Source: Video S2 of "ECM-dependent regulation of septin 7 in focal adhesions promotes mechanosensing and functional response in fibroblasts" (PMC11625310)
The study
The authors use mouse embryonic fibroblasts to ask how septin-7, a GTP-binding protein that assembles into filaments and other higher-order structures, relates to focal adhesions, integrin activation and sensing of the extracellular matrix. Focal adhesions are sorted into perinuclear (linked to actin stress fibres beneath the nucleus) and peripheral (closer to the cell edge).

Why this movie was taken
It is the live-imaging view of a peripheral region; a companion movie shows a perinuclear region. Cells co-express paxillin-mCherry, a focal adhesion marker, and Sept-7-YFP, and were imaged 4 h after plating on glass coated with 10 µg/mL fibronectin. No drug or knockdown is described for this movie. TIRF microscopy shows only the cell surface next to the glass. Left panel: paxillin in inverted grey (darker means more signal). Right panel: Sept-7 in the 'fire' colour scale (towards yellow-white means more signal). Both panels show the same zoomed field. One frame every 10 s; printed clock runs 00:00 to 20:00 min. Scale bar 5 µm.

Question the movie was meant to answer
How do septin-7 and paxillin behave over time relative to each other in the peripheral region of the cell?

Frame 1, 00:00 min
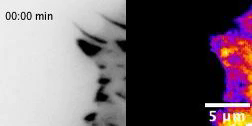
This is the edge of a fibroblast gripping fibronectin through focal adhesions, where clustered integrins bind the matrix outside and, through adaptors such as paxillin, talin and vinculin, couple to actin inside. In fibroblasts generally, small adhesions form beneath a protruding lamellipodium; those that engage actomyosin grow and elongate under tension, while others disassemble, so paxillin reports both where the cell holds on and how that grip turns over. Septin-7 is a core subunit of septin filaments, which can associate with actin and membrane. The movie asks whether it accumulates at peripheral adhesions, comes and goes with paxillin, or follows its own course.

At the start, the cell is anchored along its margin by mature-looking adhesions: a wedge about 2.5–3 µm long holds a projecting corner, slender streaks lie beside it, and smaller plaques line the edge below. The margin curves inward between these anchors, which suggests contractile tension, though one frame cannot show whether it is advancing or retracting. Sept-7 does not reproduce the paxillin plaques. It forms a patchy ventral pool, weaker at the outermost rim and richer farther in, with one strong patch near the inner end of the corner adhesion. Some of this may be soluble protein or closer membrane contact, since TIRF weights both.

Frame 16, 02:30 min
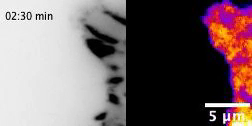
The cell is extending a thin lamella around its corner while its established adhesions keep their grip. Between 00:00 and about 01:20 the notch above the corner fills with Sept-7-positive ventral membrane, and faint paxillin appears there too; by 02:30 weak paxillin specks lie just ahead of the slender streaks, probably nascent adhesions under fresh protrusion. The streak beside the wedge thickens and loses its fine outer tip, as expected of an adhesion maturing under actomyosin pull, while an irregular plaque on the lower margin shrinks.

The wedge, plaques and margin also shift inward by 0.7–1 µm. Adhesions can slide under tension, but such a nearly uniform shift could equally be stage drift.

Sept-7 brightens over the whole edge, mostly by 01:20, and its finer patches then keep changing while the large adhesions persist. It reached the site of the new specks about a minute before they became distinct, yet stays weaker there than around the wedge, so it neither waits for paxillin nor tracks it plaque by plaque. The brightening may reflect recruitment or closer membrane contact.

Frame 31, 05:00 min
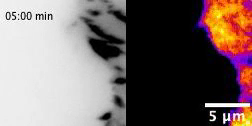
The cell is consolidating its hold at the corner and starting a new protrusion there. From about 03:20 the faint paxillin specks become distinct adhesions, one elongating by 05:00, which supports the earlier nascent-adhesion reading and suggests they survived to load. The streak beside the wedge lengthens at its outer end as paxillin gathers there. At 04:40 a thin projection extends beyond the corner, with faint paxillin and little Sept-7 at its tip. The small plaque below the wedge fades.

Sept-7 fills the formerly weak area around the new adhesions by about 03:20, then brightens in a broad patch over the corner by 04:40, without outlining individual plaques. Meanwhile a Sept-7-poor gap beneath the wedge deepens and reaches the margin by 05:00. This may mean local septin loss or membrane lifting off the glass.

Plaques move inward again, but the wedge's outer tip moves less than the lower plaques, so drift alone does not explain everything; sliding or remodelling probably contributes.

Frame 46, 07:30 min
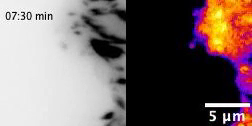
The cell is turning its trial protrusion at the corner into a broader adhesive front while its grip weakens along part of the lower margin. The small projection widens until about 05:50, draws back by 06:20, and from 06:40 the edge pushes out again as irregular lobes. Paxillin condenses there into separate specks by 07:00, and more appear by 07:30, consistent with nascent adhesions forming as membrane advances. The wedge persists, but the streak beside it thins, so that adhesion is not simply maturing.

Sept-7 stays weak in the new rim and concentrates just behind it, around the outer ends of the older adhesions. At 07:30 a Sept-7 focus appears exactly on a new paxillin speck about 1 µm ahead of the septin-rich edge, joined to it by a thin thread, so septin can reach a young adhesion as soon as paxillin does.

Below the wedge, Sept-7 stays low and falls a little further, while one lower plaque blurs and its neighbours shrink or hold. The margin itself does not draw back, and by 07:30 a faint, septin-poor lamella begins to spread under the wedge. Local adhesion turnover with septin loss is likelier than release of the edge; the ventral membrane lifting off the glass would also lower Sept-7.

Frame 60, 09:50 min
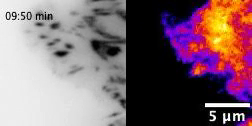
The corner has become an active protrusion that builds a new row of adhesions while the old anchors remodel. The lamella advances about 3 µm, mostly after 07:50. Faint paxillin specks within it at 08:20 darken by 09:00, and one grows into a plaque over 1 µm long by 09:50, consistent with nascent adhesions engaging actin and maturing. Paxillin meanwhile thins in the middle of the wedge from 09:00, leaving outer and inner remnants, and the slender streaks fade, so adhesion is probably being handed forward. Membrane also refills the curved lower margin with small new adhesions, so the earlier weakening there was temporary.

Sept-7 stays low across most of the new lamella, yet it gathers on some young adhesions. The speck that carried septin at 07:30 keeps one focus, which brightens with its paxillin until about 08:30 and stands well above the surrounding lamella. At the lower side of the protrusion, an isolated septin island appears at 09:10–09:20 with the first trace of an adhesion, and both strengthen together to 09:50. This qualifies my earlier claim that septin ignores individual adhesions. The darkest new plaque carries only modest Sept-7, so the two do not accumulate in proportion; local membrane closeness may contribute to the foci.

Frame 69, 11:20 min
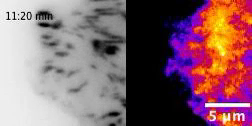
The cell is swinging its protrusion from the corner to the margin below it, and sorting which young adhesions to keep. Where the upper front draws back after 10:00, the outermost adhesions gain paxillin and lengthen, probably because halted protrusion lets actomyosin load them. The plaque I took for maturing at 09:50 thins steadily, so it did not stabilise. Below, a short adhesion appears by 10:20 and elongates by 10:40, others form beside it, and one on the lower margin strengthens.

Sept-7 fills this region in a delayed wave. Foci and arcs lie on or beside the inner ends of the new adhesions at 10:40–10:50, then merge into a broad patch by 11:20. The newest lamella, with only diffuse paxillin, runs about 3 µm beyond detectable Sept-7, and the strengthening upper adhesions also have little. Septin thus seems to follow the established lamella rather than start adhesions, though membrane height or the display threshold could exaggerate the lag.

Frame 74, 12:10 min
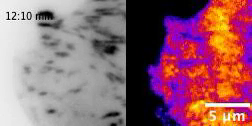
The cell is pushing the front below its corner outward by about 2 µm in under a minute, and reinforcing it with new adhesions as the older ones behind lose paxillin. Specks appear along the advancing margin from 11:30. One near the lowest part of the new front, faint at 11:40, is compact and dark by 11:50–12:00, probably as it recruits more paxillin and engages actin. Meanwhile the plaques behind the middle of the front fade, so turnover accompanies the advance, whereas the upper corner adhesions mostly hold.

Sept-7 follows: that lowest adhesion is already dark at 11:50 while septin there is barely detectable, and septin builds up over the next 20 s. A neighbouring speck precedes its septin by about 40 s. Sept-7 enters the lamella unevenly, building a patch about 2 µm behind the front while leaving a hole that closes between 12:00 and 12:10. Diffuse paxillin shows no matching hole, which argues against membrane lift-off alone, so local septin redistribution is likely. The lag at the upper front has shrunk to about 1 µm, supporting the idea of septin filling established lamella.

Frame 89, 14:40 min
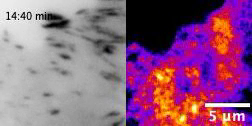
The cell has shifted its advance to the lower front while contracting around the upper corner. Diffuse paxillin reaches beyond the imaged area there by 13:00, and new specks appear, one of which is still present at 14:40. The lamella between front and corner then loses contact, leaving a curved notch by 14:20, either retracted or lifted off the glass. As it opens, the paired corner adhesions slide inward and the lower one thickens and lengthens to become the strongest, as expected under rising actomyosin pull. The large inner plaque does not shift inward with them, so drift cannot explain this.

Sept-7 again arrives late, trailing the front by at least 2 µm at 13:00. Separate foci merge by 13:20 into a patch behind the front, which extends and persists. The older inner band dims by almost half until about 13:30, then partly recovers, and a septin-poor zone separates the two pools, suggesting redistribution. The patch covers only small, weak adhesions, while the strengthening corner adhesions have little Sept-7, so septin here does not scale with adhesion growth.

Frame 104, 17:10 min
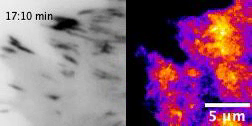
The cell has stopped advancing at the lower front and is pulling it back, loading the outer adhesions there. The paired specks beside the notch strengthen from 15:30, elongate by 16:20 and become dark streaks by 17:10, while several smaller adhesions farther back fade. The corner pair merges into one large plaque and moves inward by under 1 µm; the large inner plaque left from the old wedge shrinks without following, so contraction is likelier than drift. Diffuse paxillin begins to withdraw from the lower margin by 16:20–16:40.

Sept-7 moves the opposite way to these adhesions. Its foci lie around the paired specks at 15:00–15:30, then mostly disappear as they grow, with the steepest loss between about 16:00 and 16:40. In the outer lamella below them, septin falls to about a fifth between 15:30 and 16:40 while diffuse paxillin hardly changes, and paxillin drops only from 17:00. Septin loss therefore precedes retraction here, and lift-off of the whole membrane is an unlikely sole cause. The patch behind this front shrinks while the inner band brightens without matching paxillin growth. Septin may be redistributing inward, but fluorescence alone cannot show that the same molecules moved.

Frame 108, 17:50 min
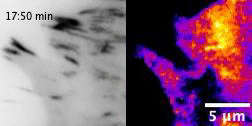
The cell is collapsing its lower front between anchors: the margin draws back by about 3 µm in 40 s, while the outer pair of adhesions holds and the lamella tapers into a projection behind them. This pair stays dark and a short streak beside it becomes clearer from 17:30, probably because the remaining grips carry more contractile load. A weaker adhesion on the retreating margin instead thins into a line and fades, its remnant ending up outside the lamella, as in a retraction fibre.

Sept-7 first condenses along the retreating margin, peaking at 17:30, then dims sharply by 17:50. Its edge now nearly meets the paxillin-defined margin, so the cell withdrew mainly the septin-poor outer lamella. A septin gap also opens farther in without a matching gap in diffuse paxillin, favouring local septin loss or rearrangement over membrane lifting alone. A little Sept-7 reaches the anchored tip, but remains low there despite strong paxillin.

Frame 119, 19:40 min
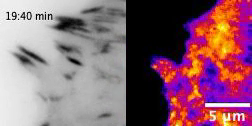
The cell has stopped collapsing and is shortening the anchored projection into a broader, better-supported corner. The outer adhesion pair slides inward by just over 1 µm and becomes two long parallel streaks, while the plaque behind the notch darkens and lengthens with little displacement; both fit sustained actomyosin load, with sliding at the weaker grip. The margin plaque below frays into faint specks by 19:40, but the edge around it edges outward again and a new adhesion appears lower down from 19:00, gaining Sept-7 within about 10 s.

Sept-7 dips further until 18:10, almost cutting off the projection, then rebounds by 18:30–18:40 as foci beside the inner part of the outer pair and along the lower margin. These foci shift within tens of seconds; by 19:40 septin refills much of the inner gap, roughly tripling there. Diffuse paxillin dips and recovers by only about a tenth, so rapid local reassembly is probable, though membrane contact may contribute. Septin returning beside still-strong adhesions shows that the opposite trend I described at 17:10 was temporary, not a fixed inverse relationship.

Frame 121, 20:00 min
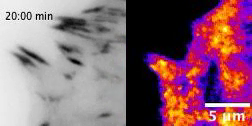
The cell holds its outer grip and edges forward along the lower margin while Sept-7 rearranges beneath it. Over these last 20 s the outer paired streaks and the plaque behind the notch barely change in paxillin, whereas the large corner plaque weakens by about a tenth. Sept-7 gathers around the outer pair and along the lower margin, whose septin-positive edge moves outward by about 0.6 µm; the paxillin-defined edge moves by a similar amount, so here septin keeps pace with protruding membrane. It draws back from the outer end of the weakening corner plaque. The refilling I noted at 19:40 was short-lived: the inner gap reopens by 19:50 and becomes a deep slit by 20:00, inward of the plaque behind the notch. Diffuse paxillin shows no matching slit, so local septin disassembly or redistribution is likelier than membrane lifting alone.

Across the movie, the order is not fixed. The first corner specks formed in lamella that septin had already entered, some young adhesions gained paxillin and septin together, and those at the fast lower front preceded septin by 20–40 s. The two overlap without scaling together; whether septin affects adhesion fate cannot be judged without perturbing it.

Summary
The fibroblast grips fibronectin through integrin adhesions, which paxillin marks, while Sept-7 forms a largely separate, changing pool on its ventral side. At 00:00 a few large adhesions anchor the margin. From about 04:40 the corner probes outward, and by 07:30–09:50 it is a broad lamella. Small paxillin adhesions form beneath it as the old wedge thins. Protrusion then swings lower, reaching beyond the imaged paxillin field by 13:00. Young adhesions fade or elongate; several strengthen where the edge halts or retracts, probably because actomyosin loads them. A notch opens by 14:20, the outer pair strengthens from 15:30, and the lower front collapses between 17:10 and 17:50. The outer pair holds, then slides inward by 19:40. Sept-7 usually enters fast-growing lamella late, builds patches behind the front, and leaves outer lamella before it retracts. It rebounds by 18:40, but an inner slit opens by 20:00. Fine septin patches change from frame to frame, although the broader inner band lasts for minutes; large adhesions keep their pattern far better over a minute.

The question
The movie answers this partly. Sept-7 and paxillin follow different courses here, linked only loosely, and their order varies. The first specks form about a minute after Sept-7 enters that lamella (01:20–02:30). Two young adhesions at the corner gain Sept-7 together with paxillin (07:30–08:30, 09:10–09:50). At the lower front, adhesions precede septin by 20–40 s (11:10–12:10), which fits the absence of septin-2 from leading-edge lamellipodia in other migrating cells (PMC535351). Outside the clock-covered corner, Sept-7 is on average slightly higher on adhesions than at randomly shifted nearby positions, though closer membrane there could contribute. Yet the strongest adhesions can be septin-poor, such as the corner pair at 14:40 and the outer pair at 17:10. No long Sept-7 bundles run in line with adhesions here, unlike in the companion perinuclear movie. One unperturbed region, whose display threshold may hide weak septin, cannot show whether septin controls adhesion fate.

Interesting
Sept-7 leaves outer lamella before the margin withdraws: it falls to about a fifth between 15:30 and 16:40 while diffuse paxillin hardly changes until 17:00. Septin loss could permit retraction, or both could follow actin changes. I am fairly confident of the order but not of cause; slight membrane lifting could contribute. Imaging with a membrane marker and F-actin, then acute septin recruitment or removal, would test this.

Sept-7-poor gaps open and close without matching paxillin gaps (12:00–12:10, 19:40–20:00). They could mark local filament disassembly or actin flow. I am fairly sure they are not lift-off alone. Photobleaching and single-molecule tracking could distinguish exchange from transport.

Sept-7 foci gather on or beside the inner ends of adhesions (10:40–10:50, 18:30–20:00), where stress fibres commonly attach. Septin may bind this actin or the nearby membrane. Confidence is low, because the broader septin pool would also overlap these ends by chance. Three-colour super-resolution imaging, randomised-position controls and brief myosin inhibition would test it.

